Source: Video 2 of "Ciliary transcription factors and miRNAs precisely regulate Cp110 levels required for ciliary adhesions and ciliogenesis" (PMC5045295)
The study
The authors use Xenopus laevis embryos, whose epidermis carries multiciliated cells with many motile cilia, to test what the centriolar protein Cp110 does in cilia formation and function. Cp110 was previously known mainly as an inhibitor of cilia formation.

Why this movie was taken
It is part of the examination of motile cilia in living embryos after cp110 knockdown. Embryos were injected with gfp-cfap20, encoding a GFP-tagged axonemal protein that marks ciliary axonemes (shown in greyscale). Left of the dashed line: control without morpholino ("uninj. ctrl."). Right: embryo injected with a morpholino against cp110 ("cp110MO"). Each panel is a single optical plane along the apical-basal axis of an epidermal multiciliated cell, a side view with apical up. Anaesthetised embryos, stage 32 in the caption (stage 30 in the methods), resonant-scanning confocal. Acquired at 30 frames per second; every third frame kept, so about 0.1 s between frames and about 10 s in total, played at real speed. No scale bar.

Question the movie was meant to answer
How do the cilia of a multiciliated cell move over time, individually and relative to their neighbours, with and without cp110 knockdown?

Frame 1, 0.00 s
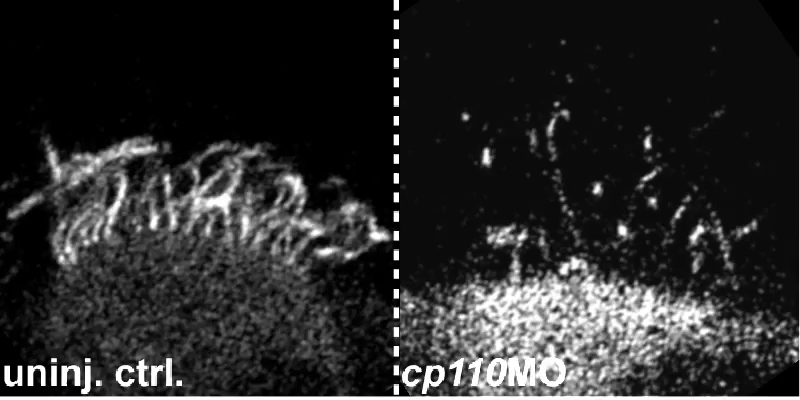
Multiciliated cells of the Xenopus epidermis drive fluid across the embryo's skin, each carrying normally a hundred or more motile cilia. Each cilium grows from a basal body docked at the apical membrane and anchored in the actin network. Dynein arms slide the axoneme's doublet microtubules to bend it. From other work, basal bodies aligned by planar polarity set a shared stroke direction, and hydrodynamic coupling helps neighbours beat in sequence as metachronal waves. Cp110 caps distal centrioles and is known mainly for blocking ciliogenesis, so its knockdown tests whether these cells also need it.

In this first frame, the control cell bears a dense row of GFP-Cfap20-marked axonemes along its domed apical surface. Many shafts stand close together, several hooking over in a similar direction, while distal segments overlap in a canopy, as expected of cilia caught at different stroke phases. The cp110 morphant cell shows only scattered axonemes, including one long, hooked cilium, and isolated fragments that are probably cilia crossing the optical plane. Its cell body holds strong GFP signal, perhaps tagged protein not built into axonemes, though expression or display gain could differ. The morphant can therefore still extend some cilia, but appears to have fewer; beating cannot be judged from one frame.

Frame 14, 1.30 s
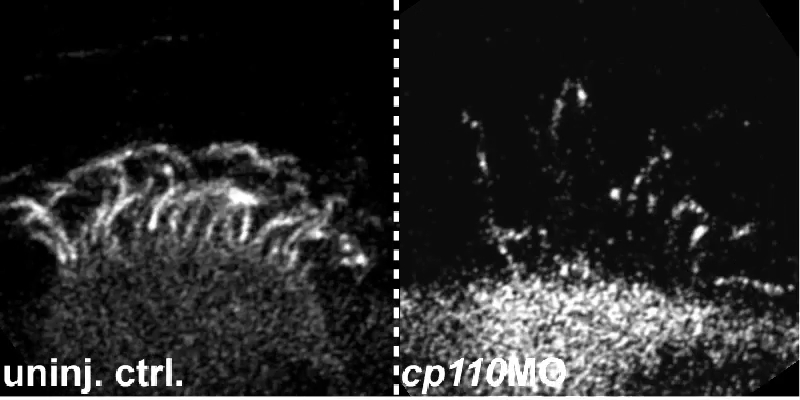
The control cell's cilia are actively beating. Their bases hold position along the apical dome while the shafts and tips take up new bends in every sampled frame. At one edge of the cell a group of neighbouring shafts swings together, leaning inward at first and outward by 1.30 s, and adjacent proximal shafts often share a curve. That fits basal bodies anchored firmly and aligned alike, with dynein-driven bending at related phases in neighbours.

The morphant's remaining cilia can also bend, so at least some axonemes have working motors. The long central cilium is hooked, then largely lost from the plane, then upright and hooked again. One lateral cilium curves outward at 0.40 s, leaves that posture from 0.50 to 0.80 s, returns to nearly the same curve from 0.90 to 1.20 s and stands steeper by 1.30 s, and its neighbours do not follow. Wide spacing probably weakens hydrodynamic coupling, although misoriented basal bodies could also scatter the strokes. In zebrafish multiciliated epithelia cilia beat at roughly 13 to 26 Hz [PMC9940908]; at such rates 0.1 s sampling gives neither beat frequency nor wave direction, and one frame may span much of a cycle.

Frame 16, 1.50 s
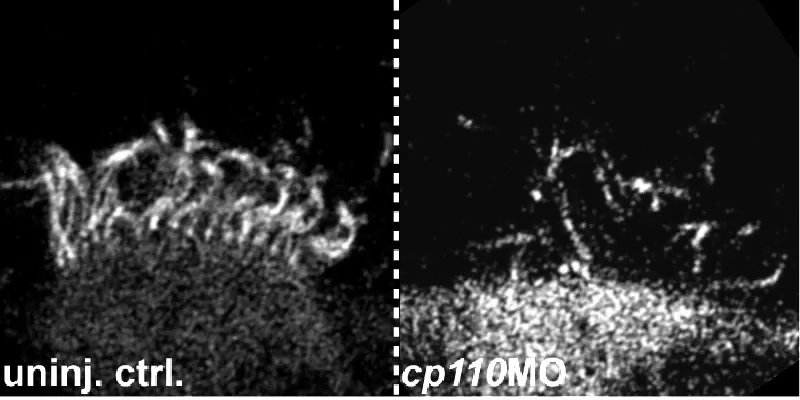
The control cell now holds different stroke phases side by side across its apical surface. At 1.50 s one edge group stands tall and nearly straight as a bundle, having leaned outward at 1.30 and 1.40 s, while cilia over the middle and opposite side are strongly curved. In other ciliated epithelia, an extended shaft typifies the effective stroke and a curled one the recovery stroke, so this pattern fits a phase gradient between local groups. The shafts stay evenly spaced and roughly parallel near their bases while their distal parts reshape most, as expected if anchored basal bodies convert dynein-driven sliding into bending.

The morphant's axonemes show no comparable grouping. Around the centre, crossing, oblique segments at 1.40 s give way to a long shaft reaching the cell surface and arching over at 1.50 s. Nearby, a short hooked cilium keeps much the same place and posture. Neighbours therefore appear to act independently, though cilia leaving the plane could hide some motion.

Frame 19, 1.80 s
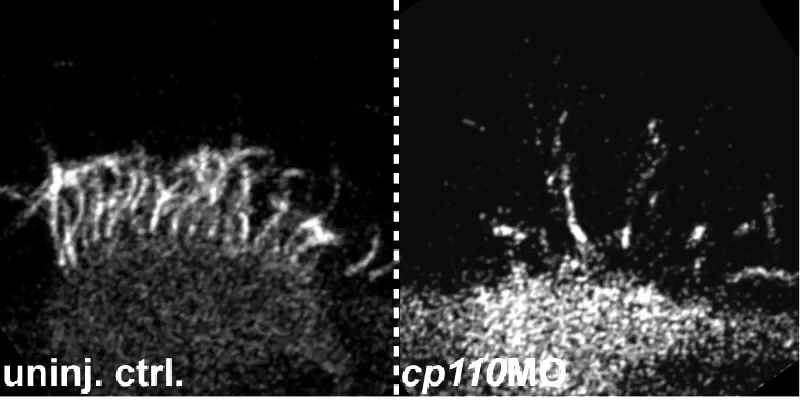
The control cell's cilia pass through coordinated stroke postures. At 1.60 s its edge groups have swept outward over the flanks, with neighbouring shafts lying nearly parallel; at 1.70 s many shafts are curved. By 1.80 s most cilia across roughly two-thirds of the apical surface stand extended side by side, while the opposite flank stays low and bent. More neighbours now share a phase than at 1.50 s, probably through common basal-body orientation and close hydrodynamic coupling. The first edge bundle is upright again, but it may have completed several cycles between samples.

The morphant's central cilium loses its arch by 1.60 s and then stays mostly erect, its proximal shaft hardly changing while its tip shifts; it could be sluggish, or sampled repeatedly near one phase. The lateral cilium takes up its outward curve again at 1.60 s and has left it by 1.70 s, a repeated excursion that fits an active beat. A neighbour goes from folded at 1.70 s to tall at 1.80 s, while another cilium lies almost flat along the cell surface, so motility persists without a shared posture.

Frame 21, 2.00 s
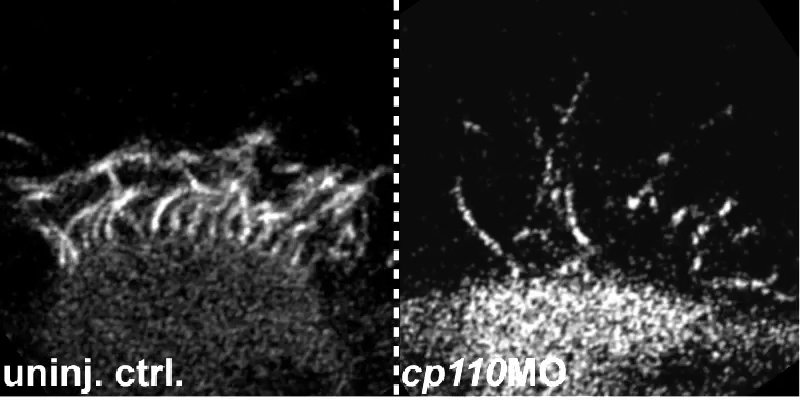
The control cell's cilia move from mostly extended to a shared curved posture. At 1.90 s shafts in the middle cross and arch into one another while a flank bundle lies swept outward. By 2.00 s a row of central neighbours bends the same way from evenly spaced bases, their distal segments forming a low canopy, and the flank cilia now slant obliquely upward. This again fits aligned basal bodies and closely coupled neighbours, with phase differing between groups.

The morphant's central cilium is probably not simply sluggish: its bright proximal shaft vanishes from the plane at 1.90 s and returns at nearly the same place by 2.00 s. This favours repeated sampling near one phase, with some movement through the plane. The lateral cilium that curved outward at 1.60 s is out of that posture at 1.90 s and back in it at 2.00 s, while on the other flank a low cilium is raised at 1.90 s and flat again at 2.00 s. Individual axonemes can therefore leave and regain a posture, but without a visible common stroke.

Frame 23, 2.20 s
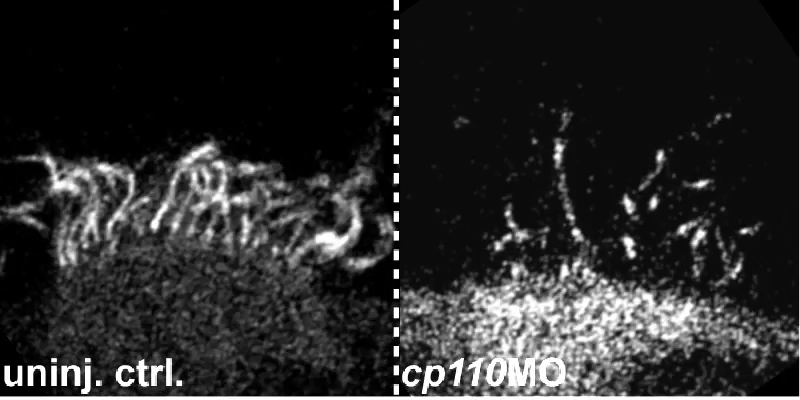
The control cell's flank cilia bend together as a group. At 2.00 s they slant obliquely, by 2.10 s they fan outward in nearly parallel arcs, and by 2.20 s several shafts gather into a dense, low bundle that curls up at its end. Meanwhile the opposite edge group and the central group stand on upright proximal shafts with bent-over tips. Close packing probably draws the flank neighbours into one posture while the groups differ in phase, though intervening cycles may be missed.

In the morphant, the central cilium lies in the plane from base to tip at 2.10 s with a bend partway up, then stands straighter at 2.20 s. Its base barely shifts, so at least this basal body appears firmly anchored. The side-leaning cilium and the flat lateral one have both left their earlier positions by 2.10 s, and short curved segments occupy the lateral region at 2.20 s. The surviving axonemes thus keep changing posture, but no group gathers as on the control flank, probably because neighbours are too sparse or differently oriented.

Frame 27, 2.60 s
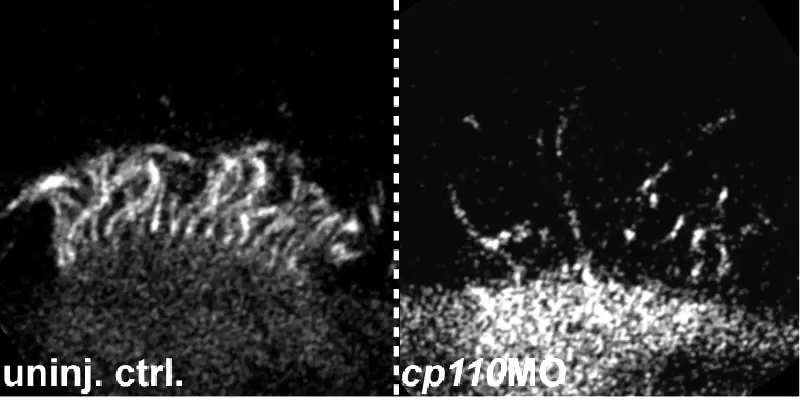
The morphant's lateral cilium shows repeated excursions, so its dynein motors probably still work. It holds an outward curve at 2.30 and 2.40 s, is low or out of plane at 2.50 s, then resumes nearly the same curve by 2.60 s. The gaps between its returns have been uneven, so they set no beat rate. Other axonemes move less: on the opposite flank a short hooked shaft stays in place throughout while its tip and neighbouring pieces rearrange, and an oblique axoneme nearer the centre keeps much the same slant whenever it is visible. These may be weakly motile, or be stretches that the stroke displaces little. The central cilium stays anchored at its base, so the cell's few axonemes still show no common posture.

The control cell's dense array again moves as groups: edge cilia arch inward over their neighbours by 2.40 s and sweep outward as a bundle by 2.50 s, while central neighbours share a slant. Crowding and aligned basal bodies probably sustain this coordination.

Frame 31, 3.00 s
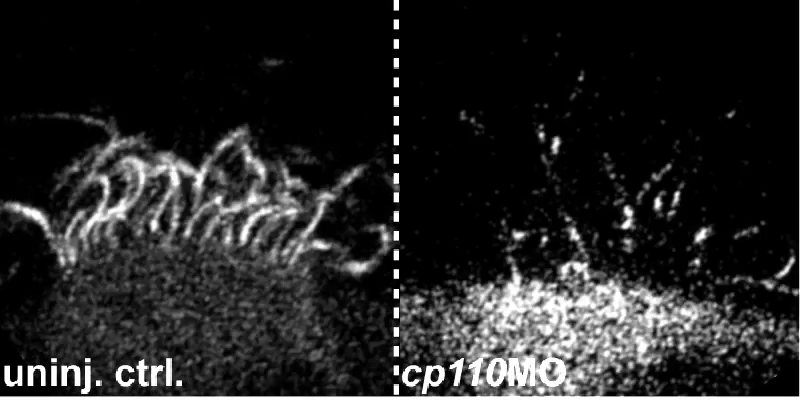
The control cell's cilia now show the clearest graded pattern so far. Central neighbours stand extended and nearly straight at 2.70 s, then bend into a low canopy by 2.80 and 2.90 s. At 3.00 s evenly spaced shafts lean the same way across the apical dome, but their bends change along the row: tall arches near one edge, peaked shafts in the middle, low folded ones toward the opposite flank. Such a sequence resembles a metachronal phase gradient, probably sustained by aligned basal bodies and fluid coupling between close neighbours, although this sampling cannot show it travelling.

The morphant's cilia still change posture without a shared pattern. One flank cilium holds its outward curve through 2.70 s and is gone from the plane by 2.80 s. On the other flank, the short hooked shaft and the raised segments beside it persist through 2.90 s, then a long axoneme lies along the surface with its tip curled up at 3.00 s. Some of the surviving axonemes therefore move far more between samples than others.

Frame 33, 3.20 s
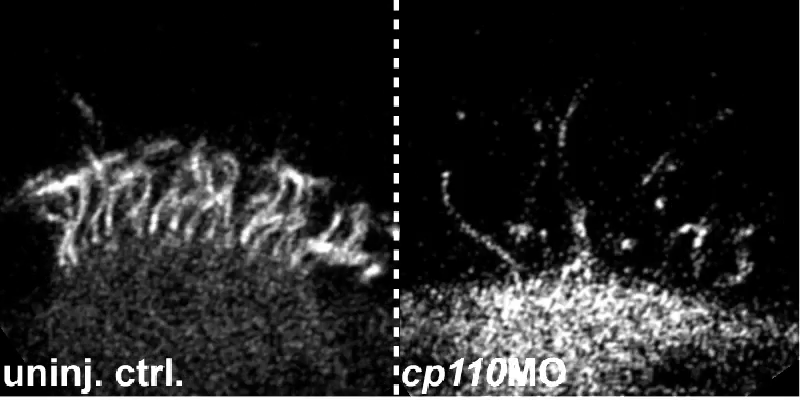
The morphant's surviving basal bodies can still support long, bending axonemes. On the flank whose outward-curved cilium disappeared by 2.80 s, only a short proximal piece shows at 3.00 and 3.10 s, but by 3.20 s a cilium lies in the plane from base to tip, slanting outward with its distal end turned up. This is probably the same cilium, so its earlier disappearance fits movement out of the plane better than loss. The central shaft stays rooted. On the other flank, the long cilium along the surface gives way to short upright pieces, then to hooked ones curling differently. The defect therefore looks more like too few, uncoordinated cilia than failed elongation.

The control cell's graded pattern is replaced within one sample: at 3.10 s upright proximal shafts carry distal segments folded into a continuous canopy. By 3.20 s one edge group bends its tips outward together, the middle cilia loop and cross, and the opposite flank lies low with upturned tips. Local groups thus keep distinct phases, but sampling still hides wave travel.

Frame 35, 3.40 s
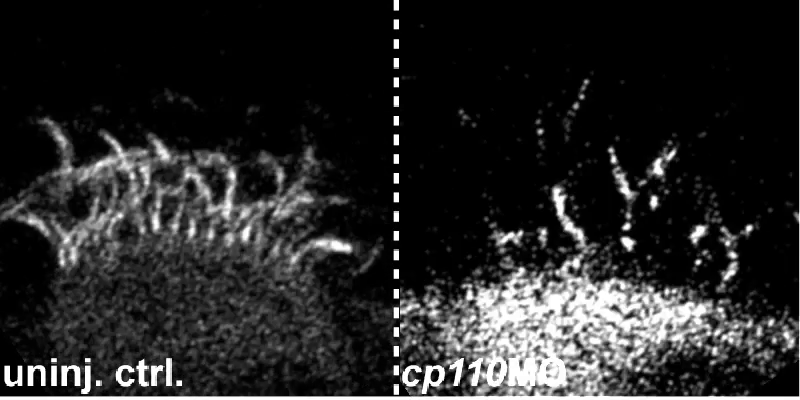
The control cell's neighbouring cilia repeat the same bend at regular spacing. At 3.30 s one edge group stands on upright proximal shafts while central cilia arch and loop over one another. By 3.40 s three distal segments near that edge rise above the canopy with nearly identical curves, and a row of short proximal segments stays evenly spaced below. This fits firmly anchored basal bodies with neighbours at related phases. The flank groups now sweep outward on both sides, one as a tight bundle, so local groups still differ in posture across the dome.

The morphant's axonemes keep moving individually. The outward-slanting cilium persists, somewhat steeper, at 3.30 s, then leaves only low pieces near its base by 3.40 s. The central proximal shaft drops from the plane and returns tilted, while two segments beside it form a Y. Axonemes do not branch, so these are probably crossing cilia or one that moved during the scan. The sparse neighbours still share no bend.

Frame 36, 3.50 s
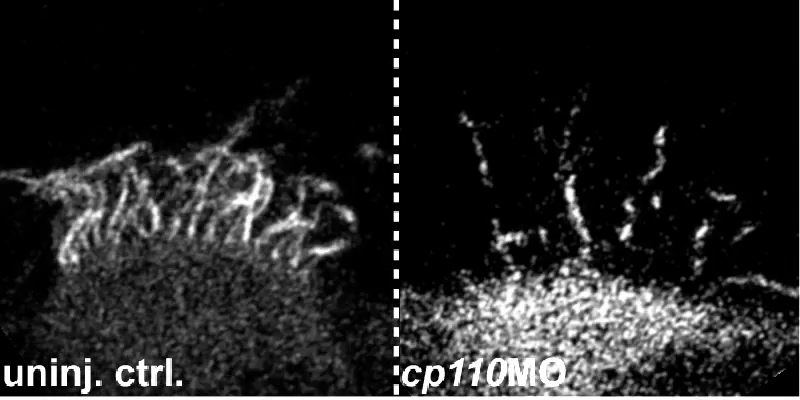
The control cell's cilia switch posture again while their bases keep their spacing. The three matching distal curves at one edge are gone by 3.50 s. There, the shafts lean together and their distal segments merge into a sheet trailing outward. In the middle, neighbouring proximal shafts share a slant and one long axoneme extends obliquely above the canopy, as if caught near full extension. On the opposite flank, the arched bundle is now a straighter, raised segment beneath looping cilia. Anchored, similarly aligned basal bodies probably keep each group in step while phase differs between groups.

In the morphant, the Y has broken into separate pieces, supporting crossing or moving cilia over any branched structure. Above the low pieces left by the outward-slanting cilium, aligned segments now rise steeply, probably the same axoneme weaving through the plane. The central shaft stands straighter, while a long cilium on the far flank lies along the cell surface. These few axonemes can bend and reorient, but still hold unrelated postures.

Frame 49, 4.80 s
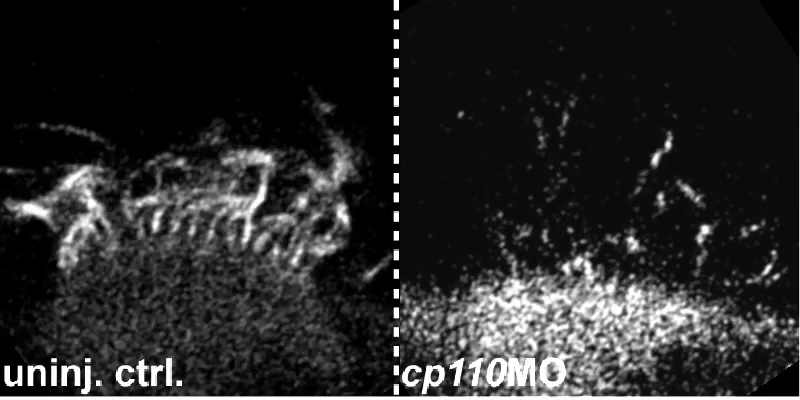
The control cell's central cilia move through a series of shared postures, ending folded together. At 4.20 and 4.40 s neighbouring shafts lean the same way from evenly spaced bases; by 4.60 s many stand upright, and at 4.80 s their distal segments lie in a low, nearly flat layer over short proximal shafts. One taller cilium rises through that layer with its tip bent over, so coordination is not strict synchrony. The flanks change separately: one fans outward at 3.70 s, folds low by 3.90 s and is looped at 4.80 s. This supports local phase groups on firmly anchored, aligned basal bodies.

The morphant's cilia still bend singly. The lateral cilium regains its outward curve at 3.80, 4.10, 4.20 and 4.70 s and leaves it between, again at uneven gaps. The central shaft, S-shaped at 4.20 s, is shorter by 4.60 s and nearly absent at 4.80 s; the hooked cilium on the far flank stays in view, so movement through the plane is likelier than focus drift. That hook's shaft barely moves throughout, so it may be weakly motile, or be a stretch the stroke displaces little.

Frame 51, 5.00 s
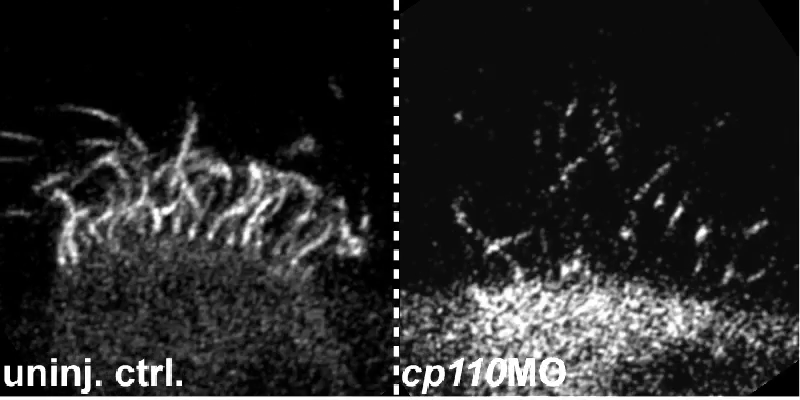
The control cell's central cilia unfold from their low layer and spread into a graded set of bends. By 4.90 s their shafts have risen at a common slant, with tips looping over, and one cilium nearer the flank is caught in a deep C-shaped bend. By 5.00 s neighbours from the centre toward that flank lean outward nearly in parallel, while one cilium stands extended above the canopy. Recovery-like folding giving way to extension fits dynein-driven beating in phase-related groups, though whole cycles may fall between samples.

In the morphant, a faint long axoneme spans from the central cell surface to a high tip at 4.90 s, then breaks into pieces by 5.00 s. The central cilium's near absence at 4.80 s was therefore probably movement through the plane rather than focus drift. Several short flank segments slant alike at 5.00 s, a hint that some neighbours share orientation, but one frame cannot show coordinated beating. One of them has hardly shifted, so weak motility remains possible there.

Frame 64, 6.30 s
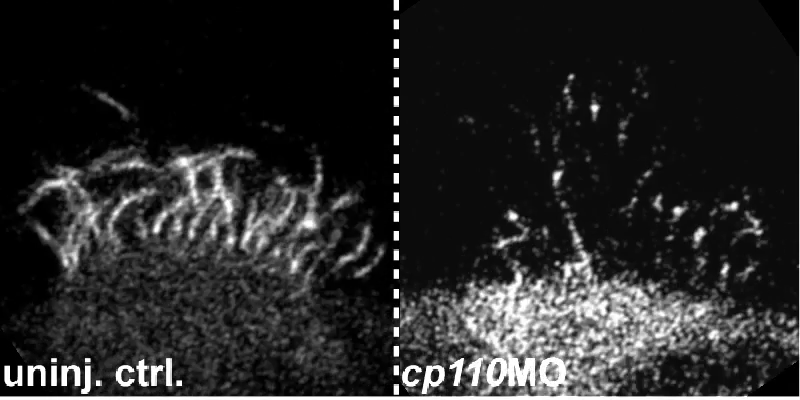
The control cell's central cilia keep cycling between looped, extended and folded postures on bases that hold their spacing. Shafts leaning together at 5.00 s cross by 5.20 s and arch over one another at 5.40 s, and a single cilium near the flank stands straight and oblique at 5.60 s. By 6.30 s two adjacent central shafts rise side by side, their distal segments bent sharply into a flat canopy, while flank neighbours share shallow outward curves. This again fits dynein-driven bending with related phases locally and different phases across the dome.

In the morphant, the central cilium moves in and out of the plane on a stable base. It forms a sharp elbow at 5.10 s, though a crossing neighbour could give the same outline, is largely missing at 5.20, 5.30 and 5.60 s, shows a bright shaft at 5.50 s, and is gently curved at 5.90, 6.10 and 6.30 s with a stronger bend at 6.20 s. Such changes between samples argue against slow motion. It looks long, but without a scale bar its length cannot be compared with the control's. The lateral cilium regains its outward curve at 5.50 and 6.00 s. The flank segments' shared slant at 5.00 s does not last: they scatter by 5.20 s and form differently oriented hooks by 6.30 s, weakening that hint of common orientation.

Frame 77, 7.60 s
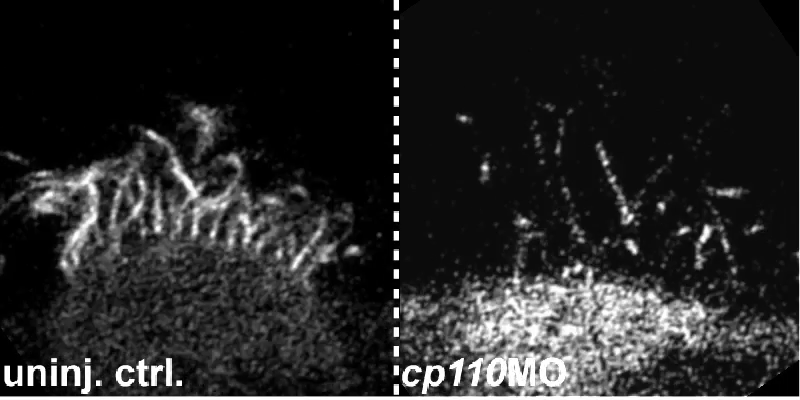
The control cell's cilia pass through postures that partly resemble earlier ones, as repeated beating would produce. At 6.50 s central cilia arch into a canopy, one shaft beside them stands straight and oblique, and the flank group loops low. Other patterns follow, including parallel, low-slanting flank shafts at 6.70 s, and a similar arrangement appears at 7.40 s. By 7.60 s it has dissolved, with one cilium extended above shorter, evenly spaced shafts. With many cycles probably falling between samples the resemblance could be chance, so it shows neither a beat period nor a phase relationship held from cycle to cycle.

The morphant's individual cilia also revisit postures. A straight segment leaning toward the central cilium stands in nearly the same place at 6.50, 7.00 and 7.60 s and fades or breaks up between, beside a second segment of opposite slant that changes less. The central cilium's gentle curve at 6.30 s becomes a pronounced bend at 7.20 s. The lateral cilium curves outward at 6.70 and 7.30 s without neighbours following, while the hooked shaft on the far flank again keeps its place. Motility therefore differs between the survivors, and number and coordination are not the only things that look reduced.

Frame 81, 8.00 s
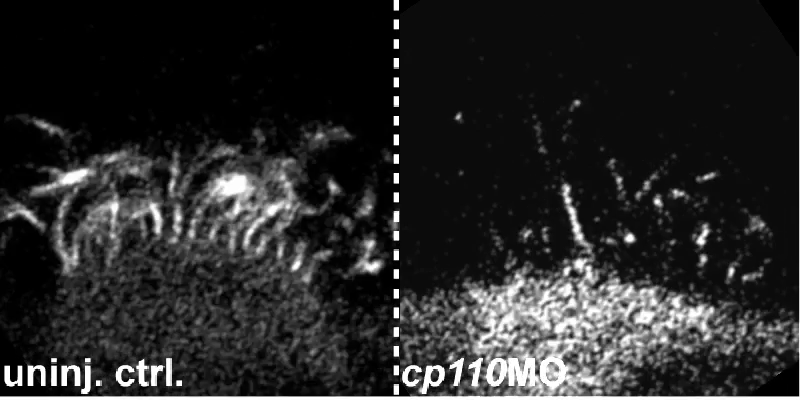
The control cell's cilia briefly sort into two neighbouring groups that bend alike, the best hint yet of a repeating phase pattern along the row. Shafts lean together at 7.70 s and cross at 7.80 s; by 7.90 s each group arches the same way, its distal segments gathered into a dense crest with a trough between. At 8.00 s one cilium stands upright near that trough while others fold beside it. The two crests could mark successive metachronal wave crests, probably sustained by aligned basal bodies and fluid coupling, but travel is still unresolved.

In the morphant, the central cilium nearly vanishes at 7.80 s, then reaches up from the same base by 7.90 s, so its anchoring and bending persist. A flank cilium appears curved at 7.80 s and is lost by 8.00 s, unmatched by neighbours. Near the centre the segment leaning toward the central cilium, long at 7.60 s, is gone at 7.80 s and only partly back by 8.00 s, while its neighbour of opposite slant stays in similar positions. The first therefore moves; the second may be weakly motile or sampled near one phase.

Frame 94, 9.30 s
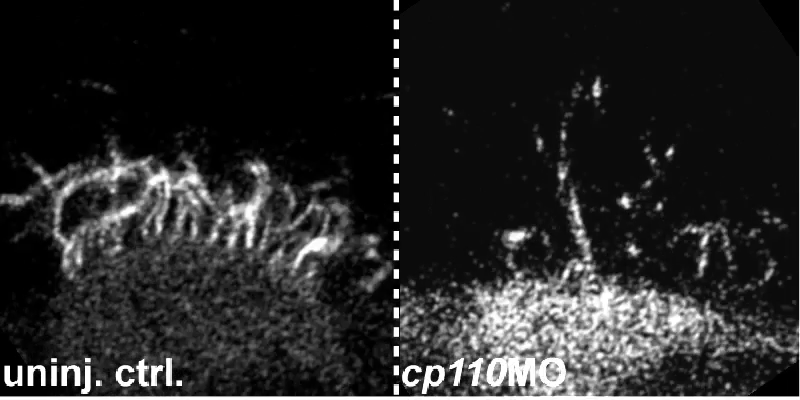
The control cell's central cilia keep returning to one shared lean, which fits basal bodies aligned to a common stroke direction. Evenly spaced shafts curve toward the same flank at 8.20, 8.60 and again, most uniformly, at 9.10 s. Between these they arch into loops at 8.40 s or lie as short proximal pieces under a flat distal layer at 8.90 s. By 9.30 s central tips converge into tufts while one edge cilium makes a wide loop. The two crests of 7.90 s were brief, so they remain weak evidence for a regular wavelength.

In the morphant, the central cilium comes and goes from the plane on a stable base. Its proximal shaft is bright at 8.30 and 8.70 s, in fragments at 8.20, 8.50 and 8.60 s, bent at 9.10 s, and traced from base to high tip at 9.30 s. The lateral cilium, not caught in its outward curve from 7.90 to 8.70 s, regains it at 8.80 and 9.20 s. The flank hook's shaft keeps its place throughout while its tip bends to differing degrees, and it shares no lean with the other cilia. Some survivors thus sweep widely and others hardly shift.

